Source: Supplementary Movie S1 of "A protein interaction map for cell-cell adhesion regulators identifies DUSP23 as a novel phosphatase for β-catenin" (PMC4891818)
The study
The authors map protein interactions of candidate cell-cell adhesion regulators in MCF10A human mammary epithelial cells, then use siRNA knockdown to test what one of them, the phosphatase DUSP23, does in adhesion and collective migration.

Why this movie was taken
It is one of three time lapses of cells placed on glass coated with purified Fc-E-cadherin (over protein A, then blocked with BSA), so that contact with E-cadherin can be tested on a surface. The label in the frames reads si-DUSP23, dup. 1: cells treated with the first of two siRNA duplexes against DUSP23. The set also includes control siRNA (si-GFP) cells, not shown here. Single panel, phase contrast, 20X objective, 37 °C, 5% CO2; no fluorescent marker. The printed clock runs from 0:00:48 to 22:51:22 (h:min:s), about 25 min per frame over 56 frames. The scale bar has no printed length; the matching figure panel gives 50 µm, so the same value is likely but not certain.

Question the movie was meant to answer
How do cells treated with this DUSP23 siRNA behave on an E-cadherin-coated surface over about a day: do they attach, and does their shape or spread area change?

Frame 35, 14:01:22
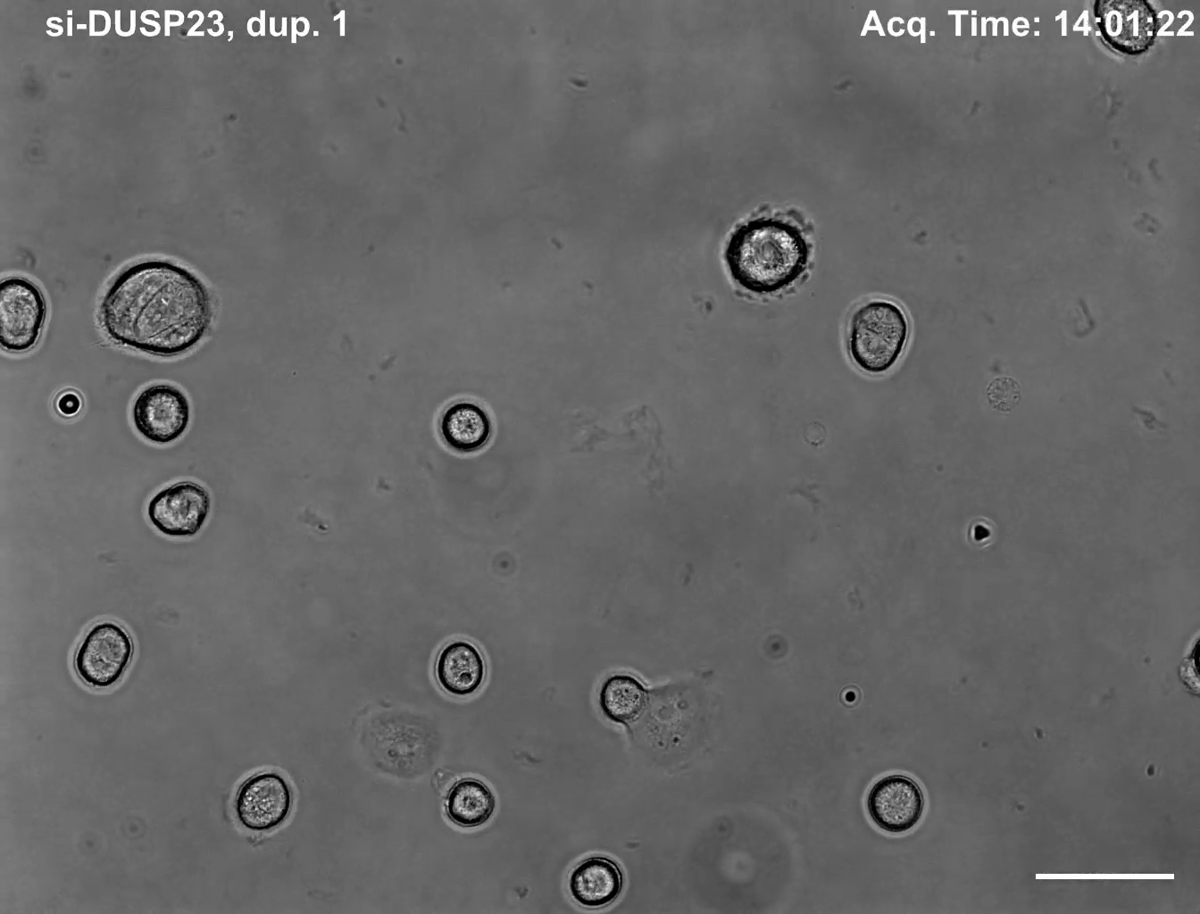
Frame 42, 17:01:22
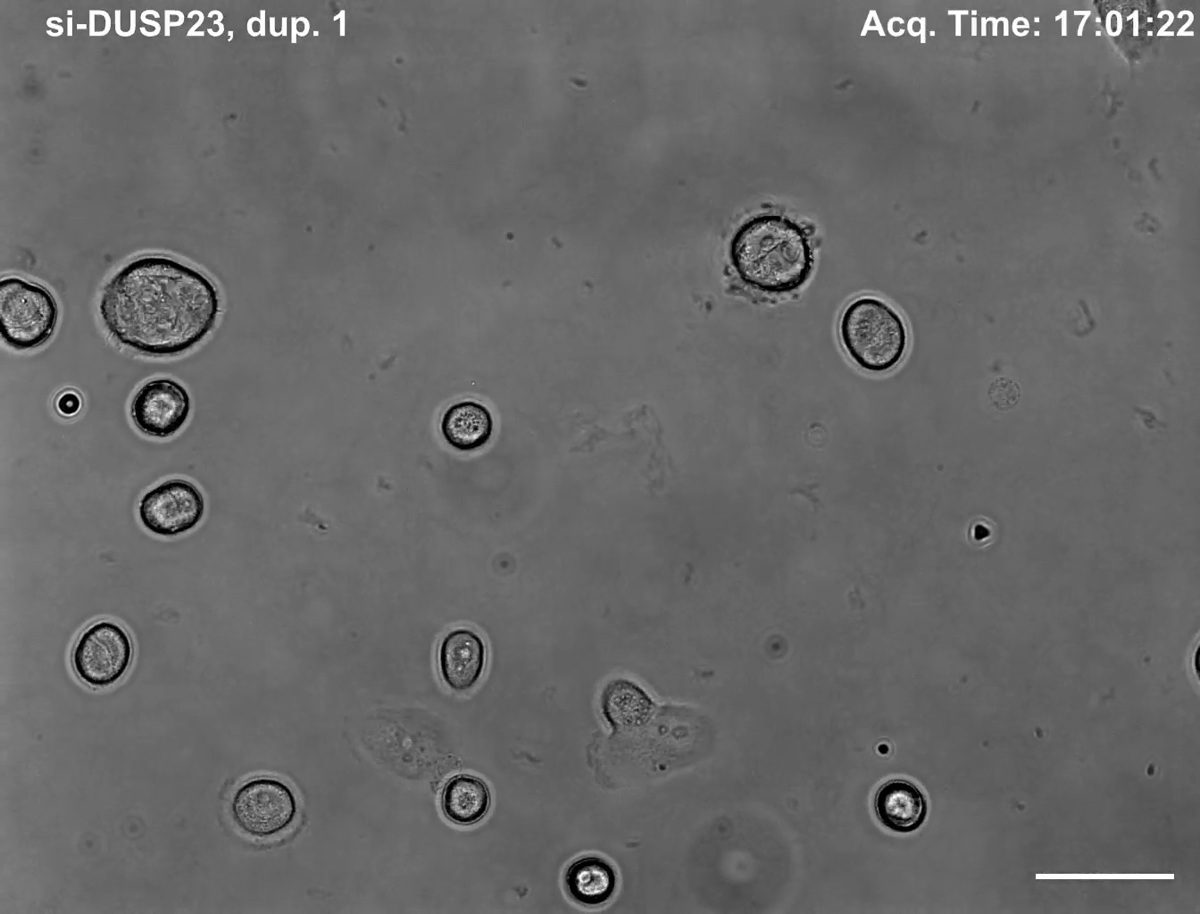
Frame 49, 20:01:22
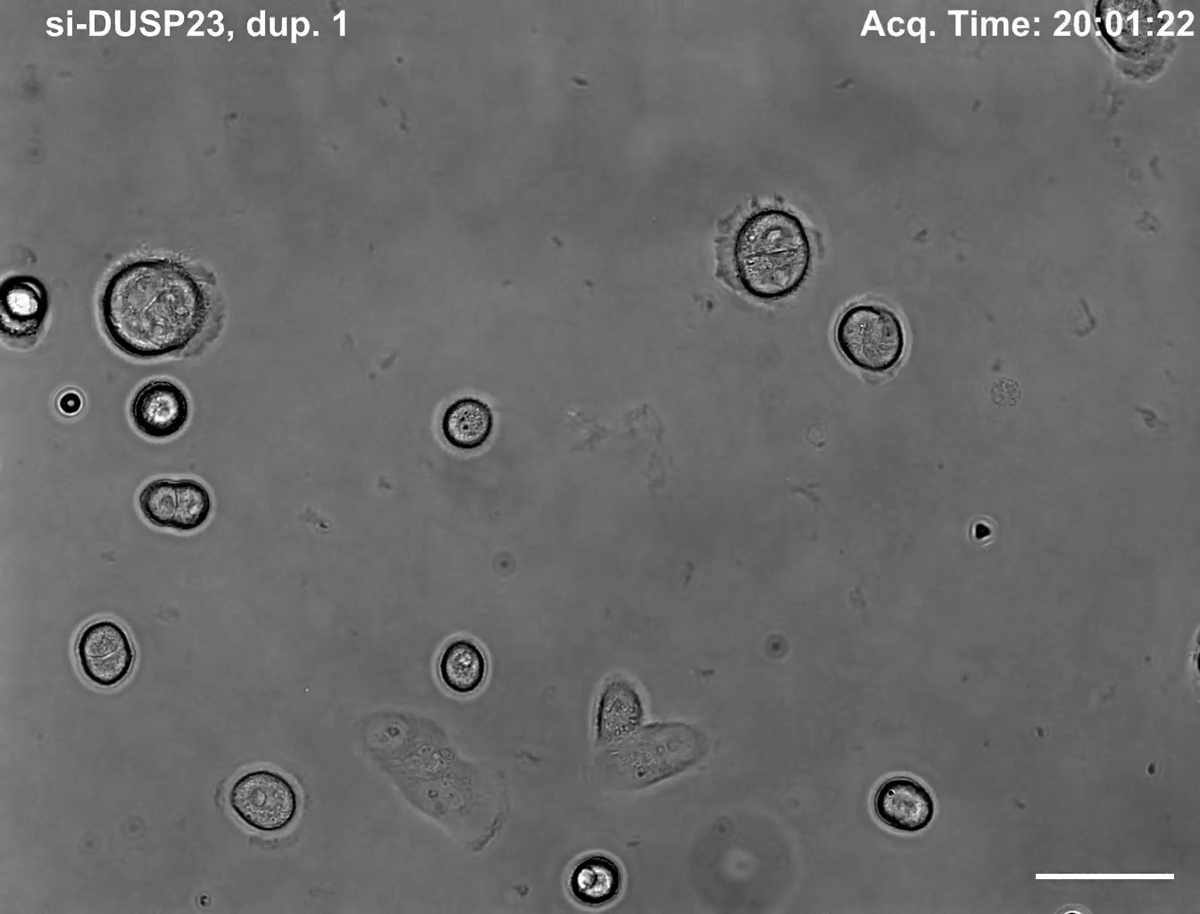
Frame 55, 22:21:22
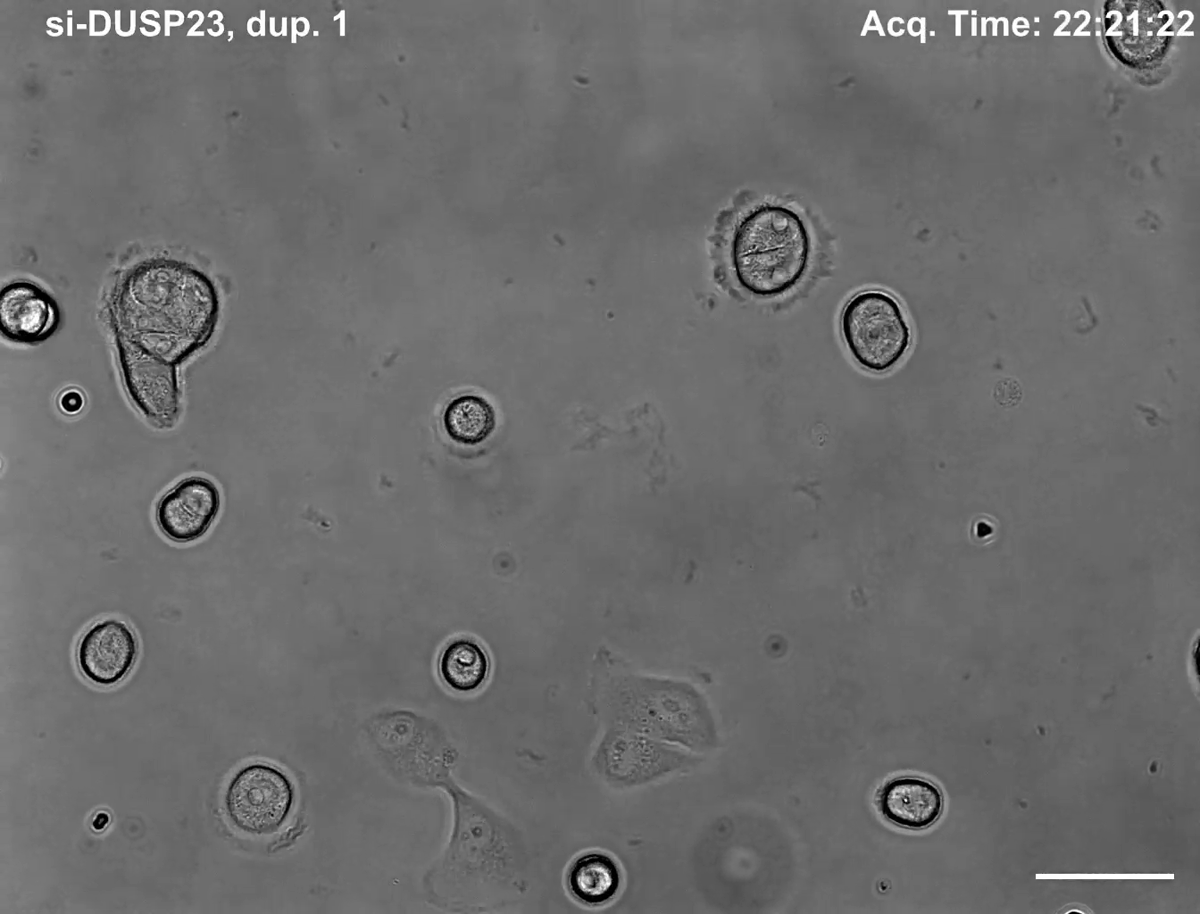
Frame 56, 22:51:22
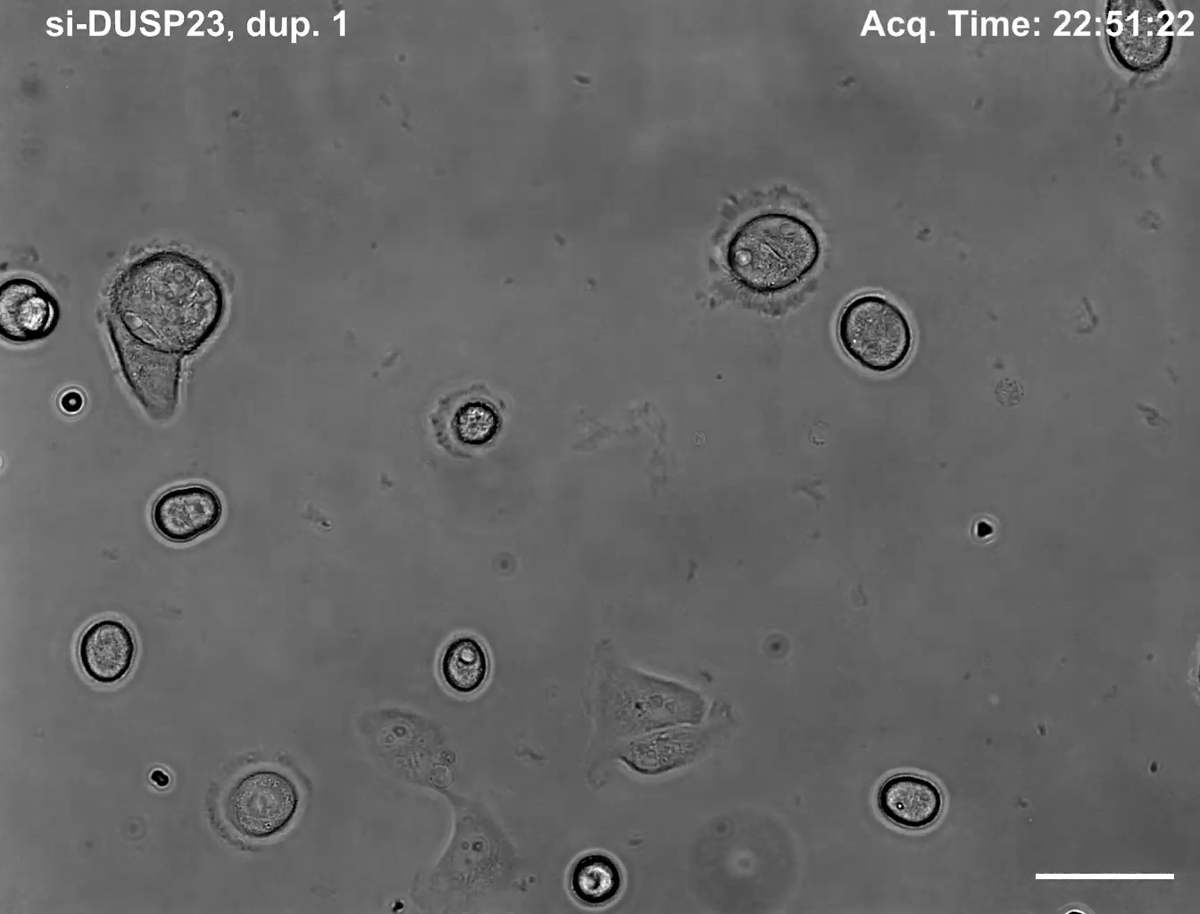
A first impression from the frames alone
A compacted sister pair appears to rotate in one direction, with a bowed seam, then pauses. Seen: the seam between the sisters steps the same way from 17:01 to 20:01 through more than a right angle while the outline stays round. It looks bowed at 20:01, then changes little until about 21:11. Established: MCF10A cells in 3D matrix can rotate coherently. Inference: weak anchoring on a cadherin surface may permit similar rotation without a surrounding gel, and the bowed interface would fit two cells each pushing past the other. What pauses it is unexplained.

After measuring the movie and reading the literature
One sister pair turns through about a circle
In one of seven cell pairs measured, two newly divided breast cells clumped on a cadherin-coated surface appeared to circle each other clockwise for about eight to nine hours, roughly one full turn without a clear stop, much as paired cells of this type are already known to do on small adhesive spots.

First, what is missing: nuclei could not be tracked, faster sampling does not exist, and an independent texture test did not confirm the turning. The claim concerns one pair of seven measured.

A mammary epithelial cell on E-cadherin-coated glass divides near 9:01, and its daughters press into a compact ball crossed by a visible seam. The first reader saw the seam turn one way, bow, then pause. The turning and bow are there; the pause is not.

By eye the seam swings clockwise from frame 42 to 52. A curved-line fit, made separately in each frame, gives 136 degrees with 10 of 10 steps non-negative (p = 0.004). From frame 33 to 56, a window I chose afterwards, 22 of 23 steps are non-negative, with 380 degrees by frame 52 and 424 by frame 55. Nine of these 24 frames are no clearer than fits to undivided cells, but none of four undivided cells showed such a run. In the supposed pause the seam moved at 37 degrees per hour against 31 before; the real slowing came earlier. Between frames 25 and 33 the fit turned the other way, though unclearly.

A seam carried past a half turn must take the cell bodies with it (inference), so true rotation is likely, about 80%; a full turn about 70%. The ball did not turn rigidly: its long axis stayed put and it was rounder when the seam stood vertical, suggesting a held footprint or some tilt. The bow is mostly a C, the same sister bulging in 16 of 20 bowed frames, so 'two cells pushing past each other', which predicts an S, is weakly supported. What drives the turning was not tested.

It is not general here. None of three pairs in the other two movies did it; they rocked or drifted. Of four pairs in this movie one is clear; a large pair, with vacuoles beside its seam, turns too fast for its direction to be fixed. No link to DUSP23 or to cadherin can be drawn.

The source paper's text, Figure 5 and supplement discuss attachment and spreading, not rotation. The behaviour is known in kind: MCF10A sister pairs rotate after division on small patterns and sometimes reverse (PMC4824460), and colonies rotate without imposed patterns (PMC9943890). Only the setting is new: one compact pair on unpatterned E-cadherin. Labelled nuclei, frames every few minutes and Fc-only glass would settle it.

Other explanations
1) Aliasing of faster or back-and-forth motion, about 9%. Against: one-way steps of 0-44 deg over 22 intervals, sampled at uneven 20 and 30 min gaps (inference). Not excluded without faster imaging; stronger for the large and right S1 pairs (mean step 53-54 deg).
2) Seam remodelled while nuclei stay, about 8%. Possible for the reader's own 136 deg; not for a continuous turn beyond 180 deg. Nuclei untested; the texture test does not exclude it.
3) 3D tumbling or tilt mixed in, about 30% as a contributor. For: seam fades at 36, 45 and 54-56; outline changes with angle. Against: seam readable at most in-plane angles.
4) Passive turning by flow, about 5%. Against: neighbours rock or stay put in the same field; the outline does not turn.
5) Drift, repeated frames or display artefact, under 1%.
6) Fit following the oval rim, about 3%. Against: 0 of 4 single cells give a one-way run; seam plain by eye.
7) DUSP23-knockdown effect: cannot tell. 1 of 4 pairs in dup. 1, 0 of 2 in dup. 2, 0 of 1 in control.

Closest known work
Nearest opened: PMC4824460, a cell Potts model fitted to MCF10A: after division 'the two daughter cells adhere to each other and start to rotate' on square patterns, reversing from time to time as seen experimentally for MCF10A (its ref. 17, not read). It also cites yin-yang pairs that rotate, sometimes stop, and resume in either direction (its ref. 16, not read). Same: cell line, sister pair after division, lasting rotation, reversal. Left as new: only the setting - a compact, barely spread pair on unpatterned E-cadherin - seen in one pair.
PMC4686989 (opened): model of confined rotation; cites Tanner 2012, Wang 2013 (mammary acini) and Leong 2013 (rotation and interface shape).
PMC9943890 (opened): T84 colonies rotate without imposed patterns; colonies, not pairs.
Not available: PMC3277511, PMC4205601, PMC3838736; known only by citation.
PMC11609601 (abstract only): two-cell-stage polarity, not rotation.

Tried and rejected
Straight-line seam fit: missed bowed seams and jumped between frames; replaced by a curved-line fit. Texture rotation by polar correlation: recovered synthetic turns, but on the real pair gave small, mixed-sign steps mostly near its null and pinned by the rim; it did not confirm the rotation. Raw fit score: single cells score as high as the pair, so only angle order and peak ratio were used. Net-turn permutation: not significant (p 0.11 for 33-56, 0.46 for 42-52); evidence rests on same-sign steps. The 33-56 window was picked afterwards; the reader's 42-52 still gives p 0.004. Upper-left S1 pair: same-sign 0.79, p 0.004, but fit ratio 1.19, single-cell level; not counted. S3 edge pair: cut by the frame.

